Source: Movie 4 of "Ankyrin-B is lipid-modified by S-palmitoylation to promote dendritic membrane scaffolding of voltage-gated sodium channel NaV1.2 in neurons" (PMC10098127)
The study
The authors ask whether the scaffolding protein ankyrin-B carries the lipid modification S-palmitoylation, and whether this matters for its location and functions in cultured mouse neurons. Earlier work linked ankyrin-B to organelle transport in axons.

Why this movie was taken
It is the mutant-rescue condition of a live transport assay. Hippocampal neurons from floxed Ank2 mice, imaged at DIV4, 48 h after transfection, received Syt1-tdTomato (synaptic vesicle protein), Cre-2A-BFP (to delete ankyrin-B) and AAAAA-ankyrin-B-GFP, with five cysteines changed to alanine to block palmitoylation. Top: Syt1-tdTomato (red) in a mid-axon stretch. Bottom: the same axon in greyscale with KymoToolBox tracking dots (red retrograde, green anterograde, blue stationary). BFP and GFP are not shown. Airyscan confocal, 5 frames/s, 0.0 to 29.8 s; no scale bar.

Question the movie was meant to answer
How do Syt1 particles behave along the axon when the only ankyrin-B supplied is the mutant form?

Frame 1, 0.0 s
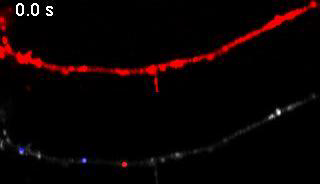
This axon carries synaptic vesicle precursors, membrane carriers containing Syt1, along its microtubules. In axons, plus ends point away from the soma, so kinesin-3 motors such as KIF1A carry these cargoes outward and dynein-dynactin brings them back. Earlier work shows that ankyrin-B binds both dynactin and the lipid PI3P, coupling organelles to the motor machinery for either direction (PMC5089861). Palmitoylation could help ankyrin-B hold onto vesicle membranes. The rescue protein here lacks five candidate cysteines, so the test is whether it can still support movement once Cre has removed the native protein.

At the start, Syt1 is spread unevenly along the axon: discrete puncta and larger clusters sit on a dim continuous background, probably unresolved vesicles plus Syt1 in the plasma membrane. Cargo has therefore reached this stretch, though some may have arrived before native ankyrin-B was depleted. A thin side process, probably a filopodium or young branch, also contains Syt1. The tracker marks two particles as stationary and one as retrograde, but one frame cannot show motion, and many puncta are unmarked. The direction of the soma is not evident yet. The mutant is not displayed here, but a companion recording of its GFP tag in what appears to be the same axon shows it expressed, with signal along the same stretch.

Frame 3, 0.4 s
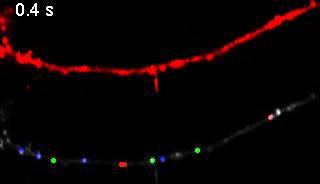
Most Syt1 carriers hold their places over these 0.4 s, but one appears to be moving. The carrier to the right of the side process, tracked as anterograde, advances a short way further right between 0.2 and 0.4 s, while the one tracked as retrograde to the left of the process barely shifts. If the tracker's labels are right, outward is to the right and the soma lies to the left, though a single small step makes this tentative.

Kinesin-3 cargoes elsewhere typically cover only a few tenths of a micrometre in 0.2 s, so small displacements are expected even during active runs. The carrier at the base of the side process is called anterograde yet stays put, as does the retrograde one beside the bright distal cluster. They may be pausing, since the label probably reflects a longer track. The extra markers reflect tracking, not new arrivals, and say nothing yet about the mutant's effect.

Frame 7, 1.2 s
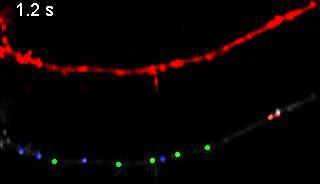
One carrier is making a sustained outward run while most of its neighbours stay put. The anterograde carrier right of the side process advances at every step from 0.4 to 1.2 s, ending beside the next Syt1 punctum. This firms up the earlier tentative step and fits outward being to the right. Such a run is probably kinesin-3 walking along a microtubule, so some anterograde transport occurs in this axon, though without a scale bar its speed cannot be given.

Left of the process, Syt1 shifts slightly toward the presumed soma by 0.8 s, then halts. Its marker changes from retrograde to anterograde there, but no outward movement follows yet. It could be a dynein-driven step ending in a pause before reversal, or two overlapping carriers with separate tracks.

The carriers at the process base, in the cluster beyond it and at the bright distal cluster barely move despite their directional labels, probably pausing or tethered. One run cannot show how well the mutant supports transport.

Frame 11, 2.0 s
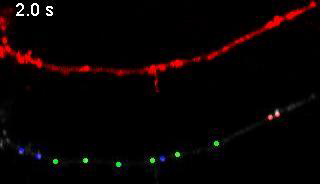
The outward run continues, and the carrier now moves through a spot where other Syt1 cargo sits. It barely advances from 1.2 to 1.4 s, then resumes with uneven steps to 2.0 s, while the compact Syt1 punctum there draws out into a streak pointing outward. Probably the carrier slowed as it met stationary vesicles and then passed them, leaving some Syt1 behind, though it could instead have left from that cluster. Crowding, or brief detachment of some kinesin motors, could cause such a hesitation.

Toward the presumed soma, the carrier previously marked stationary is marked anterograde from 1.6 s and shifts slightly outward by 1.8 s, with its Syt1 signal moving too. The next tracked carrier toward the soma makes a similar small shift at 2.0 s. These may be the first steps of runs, but are still close to position jitter. Carriers around the side process hold still, and the retrograde pair at the distal cluster shows little net movement, so clear dynein-driven transport is not yet seen.

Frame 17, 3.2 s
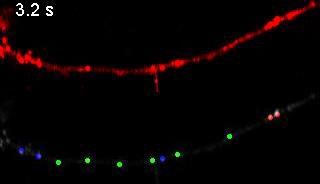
The leading carrier keeps moving outward without a clear pause, advancing at every step from 2.0 to 3.2 s, as expected if kinesin stays engaged with its track. The streak from the previous interval resolves by 2.4 s: a Syt1 punctum remains where the carrier crossed, with separate signal ahead. Since that punctum was there before the carrier arrived, this favours one vesicle passing parked cargo over a departure from the cluster. The carrier then merges with more Syt1 further along and goes beyond it by 3.2 s, so resident vesicles do not block its path, although exchange between overlapping vesicles cannot be excluded.

Toward the presumed soma, the carrier nearest the stationary pair holds until about 2.8 s, then shifts outward, possibly starting a run. The next one creeps outward with its Syt1 punctum, perhaps pulled intermittently by motors against a tether. Carriers at the side process and the retrograde pair stay put, so outward movement is still confined to a few carriers.

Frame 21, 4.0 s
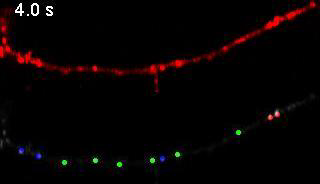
A second carrier toward the presumed soma now breaks into a clear outward run, so plus-end transport is no longer limited mainly to the leader. The carrier that had been creeping moves slowly until 3.6 s, then takes larger steps to 4.0 s. Its compact Syt1 punctum travels with the tracking mark, widening the gap from a dimmer punctum that stays behind. This supports the idea of motors pulling against a tether that then yields, though recruitment of more active kinesins could also explain the acceleration.

The carrier nearest the stationary pair also advances at most steps, making its run more convincing, but Syt1 there is too diffuse to confirm it independently. The leader continues outward in uneven steps toward the distal cluster, while resident Syt1 remains behind it. Carriers around the side process and the retrograde pair stay put. Kinesin-driven movement is therefore possible in this mutant-rescue axon, but without control axons its efficiency cannot be judged.

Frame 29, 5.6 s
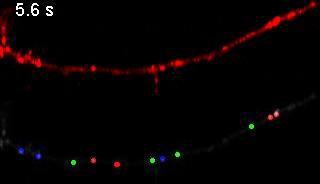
The second carrier reverses, giving the first clear inward run in this axon. Its Syt1 punctum moves outward until 4.6 s, turns without a resolvable pause, and by 5.6 s is slightly closer to the presumed soma than at 4.0 s. Its tracking label switches at the turn, so labels seem to follow segments of motion rather than whole tracks, as I first suggested. Such a switch fits kinesin and dynein sharing one vesicle, with dynein probably taking over, though elastic recoil from a tether could also pull it back. If dynein is responsible, inward transport remains possible in this mutant-rescue axon, but residual native ankyrin-B cannot be excluded.

The neighbour just outward of it holds until about 5.0 s, then edges inward, too little to call a run. The carrier nearest the stationary pair moves outward, pauses from about 4.8 to 5.4 s, then steps outward again. The leader steadily approaches the distal cluster, while the other tracked carriers stay put.

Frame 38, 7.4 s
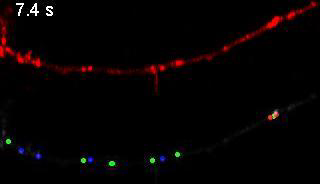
The leading carrier now reaches the distal Syt1 cluster, completing a long outward run, most likely kinesin-driven. It slows between about 6.0 and 6.8 s, then advances faster and lies among the cluster's tracked carriers by 7.2 s. It barely moves in the last 0.2 s, but whether it docks, pauses or passes through cannot yet be told, because its Syt1 merges with theirs.

The second carrier's inward run ends by about 6.0 s and it parks, so that reversal was brief. The carrier nearest the stationary pair moves outward until 6.2 s and stops just short of it. A distinct Syt1 punctum now supports this track, although it appears slightly ahead of the mark at 6.0 s. The two then sit side by side, perhaps at a shared tether or obstacle. Their outward neighbour drifts inward and also stalls. Its label then turns anterograde without clear outward movement.

Short runs and long pauses thus coexist with the leader's persistent run, but healthy axons also show such mixtures.

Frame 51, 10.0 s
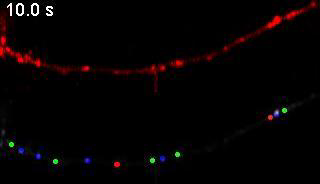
A third outward run begins in this axon. A carrier enters from the presumed soma side at the start of this interval, passes the stationary pair between about 8.2 and 9.2 s, and emerges beyond it by 10.0 s without an evident long stop. Its steady progress is probably kinesin-driven. Among the stationary cargo its Syt1 is hard to separate, but from about 9.2 s a faint Syt1 spot follows the same path in the clearer stretch beyond, so the run is real and not only a tracking result. Another tracked carrier then appears behind it.

At the distal cluster, a mark creeps outward from about 8.6 s after more than a second of little motion, but no Syt1 spot can be seen travelling with it. It may be the leader resuming after a pause, hidden in the cluster's signal, or a tracking error.

The two side-by-side carriers collapse into one Syt1 punctum by 7.8 s and stay put. They probably overlap rather than fuse, since the signal looks slightly double again at 9.6 s. Their outward neighbour drifts outward, while carriers at the side process hold still. Outward traffic therefore continues here, with no new sustained inward run.

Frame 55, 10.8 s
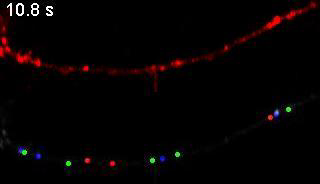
Two carriers now run outward in succession on the side nearer the presumed soma, while a third, unmarked by the tracker, runs outward toward the side process. The two soma-side carriers advance at every step and cover almost equal distances, while the parked cargo around them holds still. Their matching pace would fit similar kinesin-3 motors on separate vesicles, and the follower overlaps the first stationary carrier by 10.6 s and is just past it by 10.8 s. The leading one of the pair crosses a dim Syt1 patch that looks compact at 10.4 s and extends outward by 10.8 s, giving independent support for its track.

The unmarked carrier is a faint Syt1 spot that separates from the broad patch outward of the parked pair at about 10.0 s and has covered nearly half the distance to the process base by 10.8 s. As it leaves, the rest of the patch and its mark creep inward from 10.2 s. Two overlapping vesicles parting in opposite directions would explain this, the inward one pulled by weak dynein or by slack in a tether.

The parked pair's mark turns retrograde at 10.6 s without moving yet. Beyond the distal cluster, a mark steps slowly outward, but its Syt1 cannot be followed. Outward runs still dominate the clear movement.

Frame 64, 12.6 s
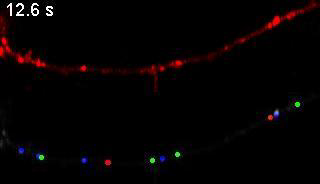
The leading runner of the pair ends its outward run at the parked cargo, so this site now halts a carrier, whereas earlier runners passed resident vesicles. It advances until 11.6 s as the parked Syt1 punctum creeps slightly inward to meet it. By 12.0 s the two share one stationary mark, and no carrier has emerged beyond by 12.6 s. A shared tether or local crowding could detach or stall kinesin here, but overlap cannot show fusion, and the runner could have been lost to tracking.

The follower hesitates near 11.2 to 11.4 s, speeds up, and edges past the second stationary carrier by 12.4 s. Its compact Syt1 spot travels with the mark. The pair's earlier matching pace has not held. The unmarked outward carrier reaches the Syt1 just short of the side process by about 11.4 s and can no longer be told apart from it.

The carrier outward of the parked site drifts inward until about 11.6 s, with its dim Syt1 patch also shifting, then stalls; its later label switches bring no clear displacement. This is still only weak evidence for dynein activity. Beyond the distal cluster a mark still steps slowly outward, again without a Syt1 spot that can be followed.

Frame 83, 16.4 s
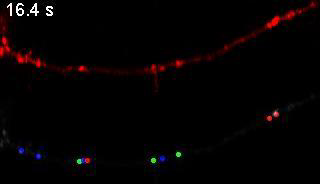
The axon now shows its longest inward run, while the follower runs outward toward the same parked cargo. The carrier outward of that site leaves its stall and moves toward the presumed soma throughout 12.6 to 16.4 s, at roughly half the follower's pace. Its dim Syt1 patch shifts with it and merges with the parked punctum. Dynein is the likely motor, because so long a displacement is hard to explain by tether recoil, so my earlier "weak evidence" for inward transport is now stronger. Residual native ankyrin-B remains possible.

The follower starts slowly, then speeds up after about 14.4 s, with a distinct Syt1 spot travelling alongside its mark until 15.8 s. By 16.4 s both carriers adjoin the parked cargo and its Syt1 broadens, while a dim spot remains behind. Microtubule ends or crowding could gather vesicles here, but pausing or passing cannot yet be distinguished. The carrier beyond the distal cluster loses its track by 13.2 s, so its fate is unknown.

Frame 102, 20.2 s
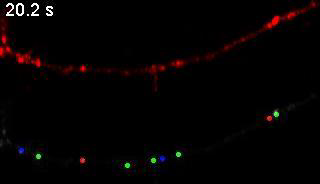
The follower most likely passes the parked cargo, so this site is not a fixed barrier to kinesin-driven transport. Its track reaches the outward side by 17.0 s, and a compact Syt1 spot then leaves with it toward the side process. It moves fastest between about 18.4 and 19.0 s, then slows as it nears the process. Because several carriers overlapped, the one leaving could instead be the earlier runner that halted there.

The inward carrier has not emerged on the soma side. By 17.6 s a single retrograde mark sits on the bright parked punctum and barely moves, so its probable dynein-driven run has ended or its track was lost in the overlap.

Near the first stationary carrier, another outward carrier appears by 18.4 s and creeps past. By 20.2 s an anterograde mark lies on the second stationary carrier, perhaps this arrival after speeding up. At the distal cluster, the outer carrier shifts slightly inward and returns, as tethered cargo or opposing motors might produce.

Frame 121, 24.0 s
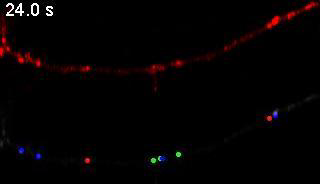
A bright Syt1 carrier enters from the distal end and runs inward, the most conspicuous inward movement so far, while outward runs continue elsewhere. It appears at the edge of the imaged stretch at 23.0 s, passes a dim resident punctum and pauses just inside it by 24.0 s. The tracker has not marked it yet. Its sustained, directed start points to dynein-driven transport from farther out in the axon.

The follower keeps to the main axon at the side process. It speeds up after about 21.4 s, reaches the process base by 22.2 s and continues slowly onto the stationary carrier just beyond. Its dim Syt1 spot has left its earlier place, and the puncta at the base now blend. Slowing here fits crowding or local track changes, but the follower does not stop for good at the base or turn in.

The anterograde mark seen on the second stationary carrier at 20.2 s was indeed a passing arrival: it is beyond it by 20.8 s and runs outward, fastest near the end. Its mark is gone near the parked cargo by 23.8 s, so overlap or tracking loss is likely. That parked Syt1 punctum shifts slightly outward and lengthens by 22.8 s, before the runner arrives, perhaps as one of its overlapping vesicles is pulled. At the distal cluster, labels switch without clear movement.

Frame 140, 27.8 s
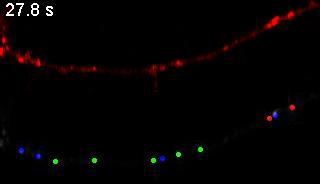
The carrier that entered from the distal end makes a long inward run, while outward carriers get past stationary cargo at two sites. It resumes from its pause at about 24.4 s, leaves the resident punctum behind, and runs inward until about 26.4 s, when it stops on Syt1 already parked just beyond the distal cluster and that Syt1 brightens. From the distal edge it has now covered more ground than any earlier inward run. Dynein probably drives it, so both directions remain possible here, but residual native ankyrin-B could contribute.

The follower pauses until about 24.6 s, then leaves the stationary carrier beside the process, is past the next one by 26.4 s and moves on steadily. The Syt1 puncta it leaves behind at the process base separate again, so its halt was probably a pause rather than docking.

Near the presumed soma, a new outward carrier passes both stationary carriers between 25.2 and 27.2 s, then slows. The cargo parked farther out resolves into two Syt1 puncta. After 26.0 s the brighter one creeps outward, and after about 27.2 s the dimmer one, at first left behind, also begins to move outward. This supports overlap rather than fusion, though one of them could be the recent arrival.

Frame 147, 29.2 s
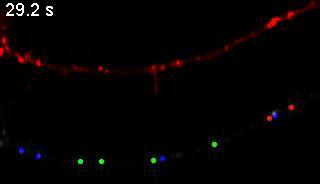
Kinesin-driven outward transport continues in several carriers at once, and one vesicle probably overtakes another near the formerly parked site. The dimmer of the two vesicles that were parked there keeps moving outward, catches up with the brighter one by about 28.4 s, and merges with its signal. The brighter carrier advances until about 28.6 s and then nearly stops, and at 29.2 s a dimmer punctum appears just ahead of it. Probably the same dim vesicle has passed the bright one, which again favours overlap over fusion, although identity is lost while the two coincide. Both have by now left the site where they were parked.

The newest carrier, just beyond the two stationary ones near the presumed soma, covers most of its distance between 27.8 and 28.0 s, then advances in small, steady steps. Such an abrupt jump could be a fast burst or a tracking correction, because its Syt1 is a dim patch that only loosely follows the mark.

The follower moves steadily toward the distal cluster. Beside the side process, one mark disappears at 29.2 s while its Syt1 punctum remains, so that track ended without the vesicle leaving. The carrier that came in from the distal end stays put beyond the cluster, and no clear inward run is seen.

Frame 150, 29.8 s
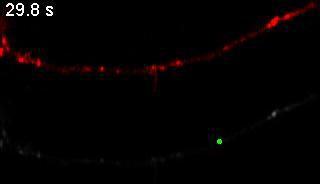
The dimmer vesicle has now clearly separated from the brighter one near the formerly parked site: it moves outward at every step from 29.2 to 29.8 s, while the compact punctum beside it barely shifts. This makes a separate stationary vesicle unlikely and strengthens the reading that one carrier overtook the other without fusing. Its pace is about twice the follower's, fitting kinesin, yet it carries no tracking mark, so the tracker can miss moving cargo.

The follower and newest carrier also continue outward, the latter now supported by a brighter Syt1 patch near its path. Beyond the distal cluster, the carrier that ran in from the distal end resumes its inward movement: its mark steps inward by 29.6 s and its Syt1 shifts and lengthens inward, probably driven by dynein. Most marks vanish by 29.8 s while puncta remain, so tracks end, not vesicles.

Over 30 s, this mutant-rescue axon supports mainly outward runs, with few but clear inward ones and much parked cargo. Whether that is impaired requires many wild-type-rescue and knockout axons, and residual native ankyrin-B remains possible.

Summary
Axons carry Syt1 vesicle precursors outward with kinesin-3 motors and inward with dynein-dynactin; ankyrin-B is thought to link such cargo to dynactin. Here a few carriers run past many that stay parked. The leader runs outward from 0.2 s, passes resident cargo and reaches the distal cluster by 7.2 s. A second carrier creeps, accelerates after 3.6 s, reverses at 4.6 s and parks by 6.0 s. From about 7.4 s, more outward runners arrive from the presumed soma side. One halts at the parked cargo by 12.0 s. The follower reaches that site by 16.4 s, most likely passes it by 17.0 s, pauses beside the side process and is still running outward at 29.8 s. An unmarked carrier also runs out to the side process between 10.0 and 11.4 s. Inward, a carrier drifts to the parked cargo from 12.6 to 16.4 s, and a bright one enters from the distal end at 23.0 s and makes the longest inward run, to about 26.4 s, resuming after 29.2 s; dynein probably drives both. The two vesicles in the parked cargo leave outward after 26.0 s, and the dimmer probably overtakes the brighter. Cargo at the side process and most of the distal cluster hardly moves. Outward direction is inferred from the tracking labels. Overall Syt1 signal falls by about two thirds, most likely by bleaching, so dimming is not read as cargo loss.

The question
The movie answers partly. With the mutant rescue, Syt1 particles still move both ways in this axon: outward runs predominate (0.2–7.2, 7.4–12.0, 9.8–29.8 s with pauses), inward runs are few (4.6–6.0, 12.6–16.4, 23.0–26.4 s), and many particles stay put, as the unmoved puncta near the side process at 0.0, 10.0 and 20.2 s show. A companion GFP movie of what appears to be this axon shows the mutant expressed, with signal moving together with several of these carriers in both directions; its near-constant ratio to Syt1 means bleed-through is not excluded. Tracking labels overstate movement, because parked carriers are often called anterograde or retrograde, and some moving cargo is unmarked; one slow outward track beyond the distal cluster (8.6–12.8 s) has no visible Syt1 spot. In the single companion axons, about a fifth of marks shift detectably in this axon and in the no-Cre control, about a tenth with wild-type rescue and almost none with Cre alone. That hints that the mutant can support movement, but with one axon per condition and differing magnifications it cannot show whether blocking palmitoylation impairs transport. Residual native ankyrin-B adds uncertainty.

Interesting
1. The parked cargo nearer the presumed soma repeatedly meets runners: some stall, others probably pass, and two vesicles leave after 26.0 s. It may mark a microtubule end, tether or nascent presynaptic site; in worm motor neurons, vesicle precursors both pause at and traverse microtubule ends (PMC7873188). The recurrence is fairly certain, its cause is not. Labelling microtubule ends (EB3) and Bassoon, and photoactivating Syt1 there, would test this and reveal exchange.

2. The second carrier turns at 4.6 s without a resolvable pause. Opposing motors may share the vesicle, with ankyrin-B possibly influencing the switch, although tether recoil could explain it. The turn is clear, the mechanism a guess. Faster imaging with acute dynein inhibition, across rescue conditions, would help separate these.

3. No runner visibly enters the side process, although it contains Syt1; the follower stays in the main axon, and the unmarked carrier is lost among the Syt1 at the base after 11.4 s. The process may lack microtubules, or its Syt1 may lie in plasma membrane. Confidence is low, since few carriers reach it. Imaging tubulin and longer sequences, with surface Syt1 labelling, would tell.

